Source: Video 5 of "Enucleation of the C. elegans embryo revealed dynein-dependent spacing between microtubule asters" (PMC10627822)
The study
The authors film centrosomes in living C. elegans embryos, including embryos made without chromosomes by a genetic method, and measure the distances between centrosomes over time. They compare these with embryos that have nuclei and with embryos in which chosen genes are knocked down by RNAi.

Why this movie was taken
It is a comparison case, an embryo with nuclei (strain DE90) at the two-cell stage after zyg-12 RNAi. zyg-12 encodes a KASH domain protein needed to attach centrosomes to the nucleus. Three markers are all GFP and share one greyscale channel: γ-tubulin (centrosomes), histone H2B (chromosomes) and PH-PLCδ1 (cell membrane). Single panel; each frame is a maximum projection of a z-stack (0.5 µm steps), 1 min apart. The printed clock runs from 00:00 to 00:23 (read as h:min); time 0 is when the two representative sister centrosomes were first detected. Yellow arrows in the first five frames mark these sister centrosomes. Scale bar 10 µm.

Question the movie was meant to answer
How do sister centrosomes move relative to each other over time when zyg-12 is knocked down?

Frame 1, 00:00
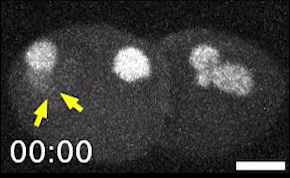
This is a two-cell *C. elegans* embryo, and its cells have probably just begun their second cell cycle. Normally each cell inherits one nucleus and one centrosome pair. The KASH protein ZYG-12 sits in the outer nuclear membrane, held there by the SUN protein SUN-1, and binds dynein, which keeps the centrosomes against the nucleus. In other work, sister centrosomes separate around the nuclear surface, driven by dynein there and by cortical forces pulling on astral microtubules, and so set up the spindle poles. Knocking down *zyg-12* removes the tether, so the movie asks how sisters move when nuclei are present but no longer hold them.

The cells are in interphase: H2B fills rounded nuclei, with no condensed chromosomes. The nuclei are abnormal. The arrowed cell, which looks larger and is probably AB, the anterior cell, holds two widely separated nuclei and a fainter nuclear body beside the outer one; its neighbour holds a lobed cluster. This probably reflects a faulty first division, since lost attachment is known to block pronuclear meeting and disrupt the spindle. The arrows place the sisters at most about 3 µm apart and close to the faint nuclear body, so detachment cannot be judged yet. Their γ-tubulin does not clearly rise above cytoplasmic background, as expected before centrosomes mature and recruit more of it. PH-PLCδ1 only weakly outlines the cells.

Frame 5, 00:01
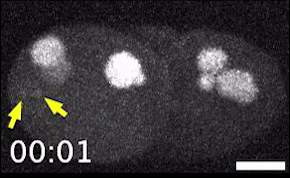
The sister centrosomes shift together toward the outer end of the larger cell, without a nucleus carrying them. Two faint, blurred γ-tubulin foci are now just detectable short of the arrow tips, about 3 µm apart, so there is no clear sign that the pair has separated since 00:00. Judging by the arrows, the pair has moved roughly 4 µm outward. Meanwhile the faint nuclear body beside the outer nucleus shifts about 5 µm the opposite way and the outer nucleus about 1.5 µm, leaving the nearer sister about 4 µm from any nuclear surface. Centrosomes and nuclei are therefore moving independently, as expected if the ZYG-12 tether is lost. Opposite motions also argue against one local cytoplasmic flow carrying everything. Cortical dynein pulling on both asters probably explains the shared drift, but microtubules and forces are not visible here.

H2B still fills rounded nuclei, so the cells remain in interphase.

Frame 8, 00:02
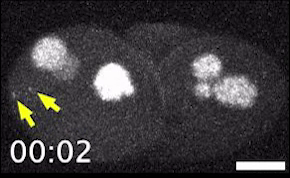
The sister centrosomes are travelling together toward the outer cortex of the larger cell. Their γ-tubulin foci are sharper, and each moves about 2 µm outward, leaving the leading sister within about 2 µm of the cell edge. Their projected spacing is about 3.5 µm, little changed from 00:01, so shared displacement dominates over separation in this interval. Cortical dynein pulling on astral microtubules, with no nuclear tether to resist it, would explain this drift. The clearer foci may mark early γ-tubulin recruitment, though better signal could also explain such a small gain.

The faint nuclear body moves about 2 µm away from the sisters while its brighter neighbour barely shifts, and the inner nucleus moves about 3 µm. Nuclei are therefore mobile without following this centrosome pair. H2B still fills rounded nuclei, so the cells remain in interphase.

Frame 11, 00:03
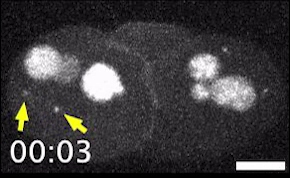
The sister centrosomes now separate quickly and reverse their outward drift. Their projected spacing doubles from about 3.5 to 7 µm in one minute, although no nucleus lies between them. If the nearest foci are the same centrosomes, the trailing sister moves about 7 µm inward and the leading one only about 2.5 µm. Such unequal motion suggests that each aster is pulled separately, probably by dynein at the cortex or in the cytoplasm, though microtubule pushing is also possible. The outer and inner nuclei move about 2.5 µm outward, against the sisters, so they remain uncoupled.

The inner sister's γ-tubulin is clearer, consistent with early maturation. Two foci also appear in the neighbouring cell, about 12 µm apart and roughly 2 µm off the nuclei, probably its own detached pair. PH-PLCδ1 sharpens at the cell boundary too, so better signal may contribute. H2B still fills interphase nuclei.

The reversal shows that the outward drift at 00:02 was transient.

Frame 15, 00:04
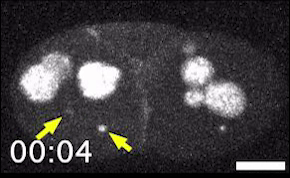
The sister centrosomes keep a similar spacing but travel together, deep into their cell and toward its neighbour. Both shift about 10 µm in one minute, while their projected spacing stays near 7.5 µm and their alignment hardly changes. The inner nucleus barely moves and the outer one shifts about 4 µm, so neither carries the pair. Such matched travel suggests a shared force, perhaps linked microtubule arrays or local cytoplasmic flow. The cell-cell contact also flattens, so cell-shape change may contribute.

The inner sister's γ-tubulin is stronger, consistent with maturation, while the outer sister stays near background. Its depth or weaker recruitment could explain that difference. In the neighbouring cell only one clear focus remains, now beyond the nuclear cluster; which of the earlier two it is cannot be told. H2B still fills rounded nuclei.

A correction: with the contact flattened, the two cells project to similar lengths, so calling the arrowed cell larger, and probably AB, is uncertain.

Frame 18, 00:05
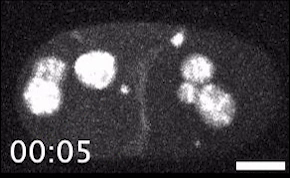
The sisters' relative movement cannot be followed in this interval, because only one clear γ-tubulin focus remains in their cell. If it is the inner sister, as its brightness suggests, it moved about 9 µm in a minute, from well below the nuclei to within about 2 µm of the inner nucleus, on the side facing the neighbour. That nucleus moved only about 2.5 µm, so it did not carry the centrosome; their present closeness need not mean attachment. Long-range dynein pulling is a plausible cause. The other sister may be hidden by bright H2B, outside the imaged depth, or too weak to detect.

In the neighbour, the nearest focus lies about 6 µm from its previous position and remains detached. The bright body near the embryo edge is probably polar-body chromatin, brighter after a depth change or slight embryo rolling, which could also hide a sister. H2B looks patchier in the neighbour's largest nucleus, perhaps early condensation, but the nuclei remain rounded.

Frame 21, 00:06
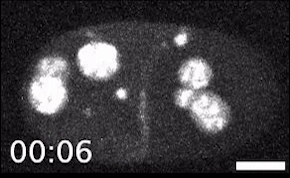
The bright centrosome has nearly stopped, moving only about 1 µm after its roughly 9 µm run, so the force on it has probably come close to balance. The inner nucleus moves about 2 µm away from it and the gap widens, which confirms that their closeness at 00:05 was not attachment. Its γ-tubulin focus is larger and brighter, consistent with continued maturation.

A faint, diffuse focus now lies below the nuclei, about 8 µm from the bright one. If it is the other sister, their spacing is close to the 7.5 µm at 00:04, with no nucleus holding them there. Its weakness could mean depth or poor γ-tubulin recruitment. Its identity is uncertain, because another faint patch persists near the cortex beyond the inner nucleus.

The neighbour's focus is no longer visible beyond its nuclei, and a dim spot near the probable polar body is only a candidate. H2B there is more clearly patchy, strengthening the case for early chromosome condensation; saturation would hide this in the arrowed cell's brighter nuclei.

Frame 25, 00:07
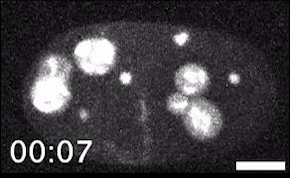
The sister centrosomes are separating again, with no nucleus between them to guide it. The faint focus persists and brightens while the rival patch near the cortex fades, so it is now the better candidate for the second sister. On that basis, their projected spacing grows from about 8 to 11 µm. The bright sister covers most of this, moving about 3 µm along the cell contact, against roughly 1 µm for the other. The balance I inferred at 00:06 was therefore brief. Unequal dynein pulling on the two asters probably explains the motion. γ-tubulin rises at both, consistent with maturation, though the weaker one remains far dimmer.

The neighbour is now in prophase: H2B has gathered into compact masses within rounded nuclei, whose surrounding haze suggests that their envelopes still hold unbound histone. A clear focus appears about 5 µm beyond these nuclei, probably one of its detached centrosomes. In the arrowed cell, the faint nuclear body gains a compact H2B clump, so condensation is probably under way there too.

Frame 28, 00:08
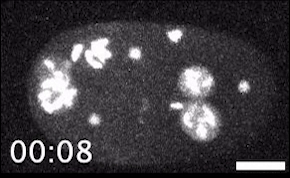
The arrowed cell is entering mitosis as its sister centrosomes keep separating. The inner nucleus has lost its diffuse H2B haze, leaving sharply condensed chromosomes, which suggests that its envelope has become permeable and unbound histone has escaped. Haze persists around part of the outer group, so its breakdown may lag.

The sisters' projected spacing grows from about 11 to 16 µm. The brighter one moves about 5 µm toward the embryo's side, the other about 2.5 µm, still unequally. The weaker sister gains γ-tubulin, consistent with maturation. No chromosomes lie on the line between them, so separation continues without a nucleus to guide it, leaving any forming spindle to capture chromosomes from one side.

The neighbour's two large nuclei keep their haze, but its small one is now a compact bar, probably after losing its envelope.

A correction: saturation hid how advanced the arrowed cell was at 00:07; it now leads its neighbour, supporting AB, which normally divides first.

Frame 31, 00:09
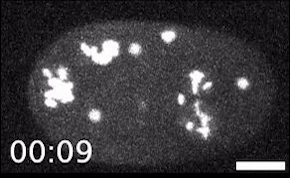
The sister centrosomes stop separating as both cells enter mitosis. Their projected spacing holds near 16 µm, and both shift together by just under 1 µm. The neighbour's centrosome shifts similarly, so slight whole-embryo movement could explain this. Probably outward pulling on the two asters is now balanced, perhaps by spindle microtubules linking them. The weaker sister nearly matches the other in γ-tubulin, so maturation was delayed rather than blocked.

The arrowed cell's outer group has lost its haze and tightened, suggesting that its envelope is now permeable. The inner group gathers its separate piece and shifts toward the nearby centrosome, consistent with early microtubule capture, yet all chromosomes still lie to one side of the line between the sisters.

The neighbour's two large nuclei also lose their haze, and most of their chromosomes form a ragged line facing its visible centrosome, probably early congression.

A correction: the arrowed cell's lead is about a minute at most, which weakens the support for AB.

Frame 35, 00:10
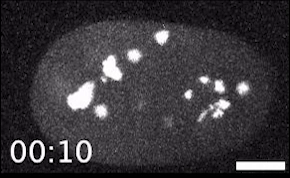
The arrowed cell's chromosomes are being drawn toward the line between the sister centrosomes, probably as spindle microtubules capture them from one side. The outer group tightens and moves almost 5 µm, the inner about 3.5 µm, so each roughly halves its distance from that line. A small H2B piece lies between the groups. Neither group has aligned midway between the poles; each lies nearer a different centrosome.

The sisters approach for the first time since separating widely: their projected spacing falls from about 16 to 13 µm as each moves roughly 1.5 µm inward. Chromosome-microtubule linkage may now resist outward pulling on the asters, though tilting of the axis could also shorten the projection. γ-tubulin is now similar at both.

In the neighbour, most chromosomes scatter and shift about 4–5 µm toward the clear centrosome, suggesting attachment mainly to that pole. A faint patch on the opposite side may be its second centrosome.

A correction: the neighbour's ragged line at 00:09 has broken up, so it was probably not stable congression.

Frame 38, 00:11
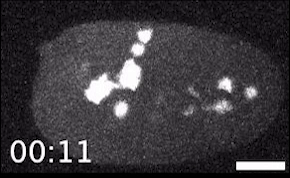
The arrowed cell is assembling a spindle from one side: its sister centrosomes hold the inner chromosomes between them while the outer group lags. Their projected spacing stays near 13 µm, but their axis turns about 15°, mainly because the lower sister moves roughly 4 µm toward the neighbour and the other only about 1.5 µm. Microtubule links to the chromosomes probably now help hold the poles at this distance.

The inner group reaches the line between the sisters, close to midway. The outer group shifts toward the middle along that axis yet stays about 5 µm to its side, joined to the inner group by a strand of H2B. The resulting plate is oblique and incomplete. The probable polar body moves the opposite way, so embryo drift alone cannot explain these movements.

In the neighbour, most chromosomes tighten into two masses near the clear centrosome, leaving dim pieces behind. Its H2B fades, probably from a depth change.

A correction: the faint patch proposed as the neighbour's second centrosome at 00:10 is not clearly recovered, so that identification is weaker.

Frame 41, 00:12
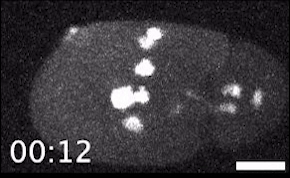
The arrowed cell has probably entered anaphase, about 3–4 min after its envelopes became permeable. The inner chromosomes, one mass at 00:11, now appear as two masses on the line between the sister centrosomes, about 6 µm apart and each nearer its own pole. The sisters' projected spacing widens from about 13 to 17 µm, as expected when chromatid cohesion is lost and the asters are pulled outward, with spindle elongation possibly contributing. Some of this could be tilt, because centrosomes and probable polar body also share a roughly 2 µm shift.

The outer group still fails to divide: it moves as one block beside the lower mass, about 3 µm off the axis, so missegregation is likely.

The lower sister's γ-tubulin looks broader and patchier, perhaps as pericentriolar material loosens. The neighbour's centrosome elongates across the direction to its chromosomes, consistent with pulling, while a faint thread trails from them, perhaps stretched chromatin.

A correction: edge indentations place the cell contact nearer the neighbour's end, so the arrowed cell again looks larger, favouring AB.

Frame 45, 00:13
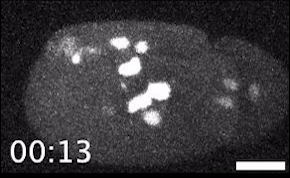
The arrowed cell continues an uneven anaphase while its sister centrosomes stop separating. The chromatin masses nearest the two poles move from about 6 to 7.5 µm apart, and one now lies within about 4 µm of its centrosome, as expected if spindle microtubules draw chromatids poleward. Chromatin still sits off the axis and a faint H2B piece lags between the poles, so missegregation remains likely. The masses on the off-axis side have changed shape and cannot be matched securely to the earlier outer and inner groups.

Two bright bodies lie beyond the other mass. One must be the probable polar body, which already touched that pole at 00:12, so the centrosome need not have split. The elongated body is probably the centrosome: it lines up with the chromatin and the opposite pole and keeps its distance of about 5.5 µm from its chromatin. On that reading the spacing stays near 17 µm; with the other body it would be about 15 µm. Its stretch across the axis would fit cortical pulling.

The axis then turns about 35°. AB spindles normally skew during division (PMC7394549), so this may be intrinsic. A second compact body beside a hazy patch also moves almost 6 µm inward from the cell edge and the neighbour dims, so embryo rolling could contribute.

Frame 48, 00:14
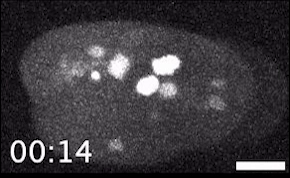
The sister centrosomes hold their distance while the whole mitotic apparatus turns. Their projected spacing is about 16.5–17 µm before and after, if the dimmer outermost body is one of the centrosomes, while the axis swings roughly another 40° toward the embryo's long axis. One chromatin mass still sits about 5.5 µm inside that pole and about 7 µm from the nearest mass on the other side, so spindle microtubules probably couple poles and chromosomes as a unit. AB spindles normally make such a skew, with a mean of about 38° over cytokinesis (PMC7394549), and the matched control AB axis turns about 55° in the first two minutes of anaphase. The turn therefore need not come from lost attachment. The second compact body also shifts about 5 µm, another body appears near the opposite embryo edge and the outline changes, so rolling probably contributes.

Chromatin masses round up, perhaps entering telophase. The chromatin beside the other sister is now two separate bodies, one farther off the axis, so uneven segregation persists. The mass near the outermost body looks larger and dimmer: early decondensation or depth. γ-tubulin dims at both poles, consistent with mitotic exit, though depth may contribute. No cleavage furrow is evident.

The probable polar body is no longer distinct beside the pole. The neighbour fades further, so its progress cannot be judged.

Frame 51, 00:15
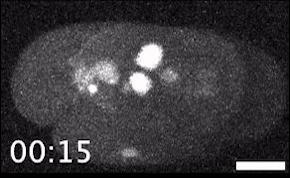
The arrowed cell is probably in telophase, and only one of its sister centrosomes can still be identified. Its two brightest chromatin masses become rounder and smoother, suggesting that separate nuclei are re-forming on one side instead of one. The mass on the other side broadens and dims, as decondensing chromatin would, though depth could contribute. A faint H2B patch beside one bright mass may be lagging chromatin.

The sister beyond the bright masses fades further, consistent with γ-tubulin loss as mitosis ends. The dim pole body opposite it at 00:14 is no longer distinct. The hazy body now lying outermost cannot stand in for it, because that haze was already present as a separate patch at 00:13–00:14. Sister spacing therefore cannot be measured.

The chromatin masses turn about another 20° in the same sense, bringing the two groups nearly along the embryo's long axis. The second compact body circles the same way, so this could be continued AB skew, rotation of the cell contents or rolling of the embryo. An edge notch appears at the embryo's end, far from the middle of the spindle, so it is not clear evidence of cytokinesis.

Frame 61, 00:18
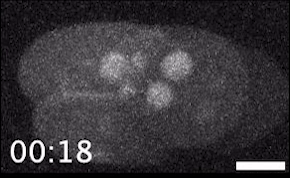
The arrowed cell has left mitosis and is rebuilding several interphase-like nuclei instead of two. Its two brightest chromatin masses change from saturated to evenly dim H2B and swell slightly, from about 4.5–5 to 5–5.5 µm, as expected when chromosomes decondense and nuclei import material. Depth could also dim them. In the other group, one similar nucleus and one smaller nucleus become distinct by 00:17. The larger probably formed from the broad chromatin mass seen there at 00:15, since its total H2B signal is similar. This uneven set fits the chromosome missegregation inferred earlier. The compact spot beside this pair persists to 00:17; at 00:18 a dim body lies near its last position and may be the same object.

PH-PLCδ1 marks a boundary running inward from an edge notch toward that body from 00:16. A second notch indents the opposite side near the gap between the nuclear groups at 00:16–00:17. Together these may be a new furrow, but the existing cell contact turned into view could look similar, so cytokinesis remains unproven. No convincing γ-tubulin focus persists, so sister spacing cannot be measured.

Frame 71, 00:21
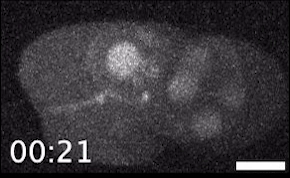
The arrowed cell is in the next interphase, with nuclei still growing, and cytokinesis is now better supported. The larger nucleus of the group beside the PH-PLCδ1 boundary expands from about 6 to 7 µm, consistent with histone import and chromatin decondensation, with the small nucleus still separate beside it. The other pair fades, probably through depth, but moves together about 5 µm away, so the gap between the nearest large nuclei widens from about 11 to 13 µm. Two rounded nuclei, probably the neighbour's, emerge beyond them and barely move, so rolling alone does not explain that. A very faint nucleus also becomes detectable on the other side of the boundary at 00:19, as expected if the boundary divides separate cells.

The PH-PLCδ1 boundary extends inward, while the dim body near its tip sharpens into a compact focus by 00:20 that lies between the separating groups. If it is the compact body followed since before any furrow, it is not a new midbody and is more likely polar-body or residual chromatin. In the matched control, a bright compact body likewise moves in from the cell edge during anaphase and settles on the boundary between the AB daughters. The shared channel cannot decide. Without an identifiable sister pair, centrosome spacing remains unmeasurable.

A correction: the dim body became more compact rather than swelling, so calling it possibly the earlier compact spot at 00:18 is favoured over a new structure.

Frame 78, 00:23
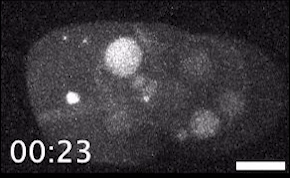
The cell holding the largest nucleus is well into its next interphase, and its newly detected foci may be the next sister centrosomes. Two small γ-tubulin-like foci appear near its cortex at 00:23, about 4 µm apart; the nearer lies roughly 5 µm off the nucleus. That would fit a newly duplicated, detached pair, so centrosomes probably still fail to attach, but one timepoint cannot prove identity or motion. The nucleus grows from about 7 to 7.6 µm and brightens, though depth contributes. The small nucleus beside it now resolves as two bodies, fitting fragmented chromosome inheritance.

At 00:22 the PH-PLCδ1 boundary extends nearly to the compact focus, and the faint nucleus across it is visible again. This strengthens the case for separate cells, but not which division formed them. The focus could still be a midbody, but if it is the compact body already present before the furrow, chromatin is likelier. The brilliant body travelling about 6 µm along the boundary between 00:21 and 00:23 is too large for an interphase centrosome and is probably polar-body chromatin, re-entering view as the embryo rolls.

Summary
Normally ZYG-12 and dynein hold centrosomes on the nucleus, whose surface guides sister separation. After *zyg-12* RNAi, the arrowed interphase cell, probably AB, contained several nuclei, and its sister centrosomes lay about 4 µm from any nucleus by 00:01. The sisters moved independently of the nuclei, sometimes together, as in a shared shift of about 10 µm between 00:03 and 00:04. Dynein pulling on the asters probably contributed, but microtubules were not imaged. γ-tubulin rose at both centrosomes, later at one. They were far apart when the nuclei lost their diffuse H2B (00:08–00:09), with all chromosomes to one side of the line between them. The sisters then drew closer as chromosomes moved toward that line (00:10–00:11), consistent with one-sided microtubule capture. Anaphase probably began near 00:12 with chromosomes misaligned, and the spindle axis then turned about 70° in two minutes, resembling normal AB skew with some embryo rolling. Several unequal nuclei re-formed and grew (00:15–00:23), and a PH-PLCδ1 boundary extended between nuclear groups, so cytokinesis is likely but unproven. Two new γ-tubulin-like foci, about 4 µm apart and off the nucleus, appeared at 00:23. The neighbour entered mitosis almost simultaneously, whereas the control's P1 lagged AB by 2–3 min.

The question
The sisters still separated widely without nuclear attachment, but irregularly. Their projected spacing was about 3–3.5 µm through 00:02, 7–7.5 µm at 00:03–00:04, about 8 µm at 00:06, 11–11.5 µm at 00:07 and 16 µm at 00:08–00:09. It fell to 13 µm at 00:10–00:11, then was about 17 µm at 00:12–00:14, with one pole probable rather than certain after 00:12. In the matched control movie (Video 3), sisters stay against one nucleus and part smoothly: about 2 µm at 00:01, 5 µm at 00:04, 9 µm at 00:06–00:07 and 11–12 µm at 00:08–00:10. Nuclear attachment is thus not required for separation here; it probably steadies it and limits the distance before the spindle forms. The answer is partial: a sister was lost at 00:05, its identity at 00:06 is inferred, and no pair is trackable from 00:15 until the possible new foci at 00:23. Projection hides depth, only one embryo of each kind was compared, and forces were not measured.

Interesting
1. One sister gained γ-tubulin later than the other, nearly equalling it by 00:09. Control sisters also look unequal until about 00:08, so losing attachment is probably not the main cause; mother and daughter centrioles may recruit pericentriolar material at different rates. Confidence is moderate to low because depth affects brightness. Quantify SPD-5 and γ-tubulin in 3D with a centriole-age marker.

2. Chromatin apparently separated about 3–4 min after the nuclei lost their haze, although one chromosome group remained off-axis. The control AB cell took about 3 min, so misalignment caused little or no visible delay. A weak spindle checkpoint could explain this, since AB delays less than P1 when spindles are monopolar (PMC13104992), or attachments may have sufficed to satisfy it. Confidence is moderate for misalignment, lower for anaphase timing. Compare timing after *mdf-1* RNAi, imaging kinetochores and tubulin in separate colours.

3. The sisters shifted about 10 µm together at nearly constant spacing (00:03–00:04). Linked asters, a shared pull or cytoplasmic flow could explain this. Confidence is moderate to low, since the cell also changed shape and tracking at 1 min intervals is ambiguous. Use faster 3D imaging with yolk tracking, and deplete GPR-1/2 to reduce cortical pulling.

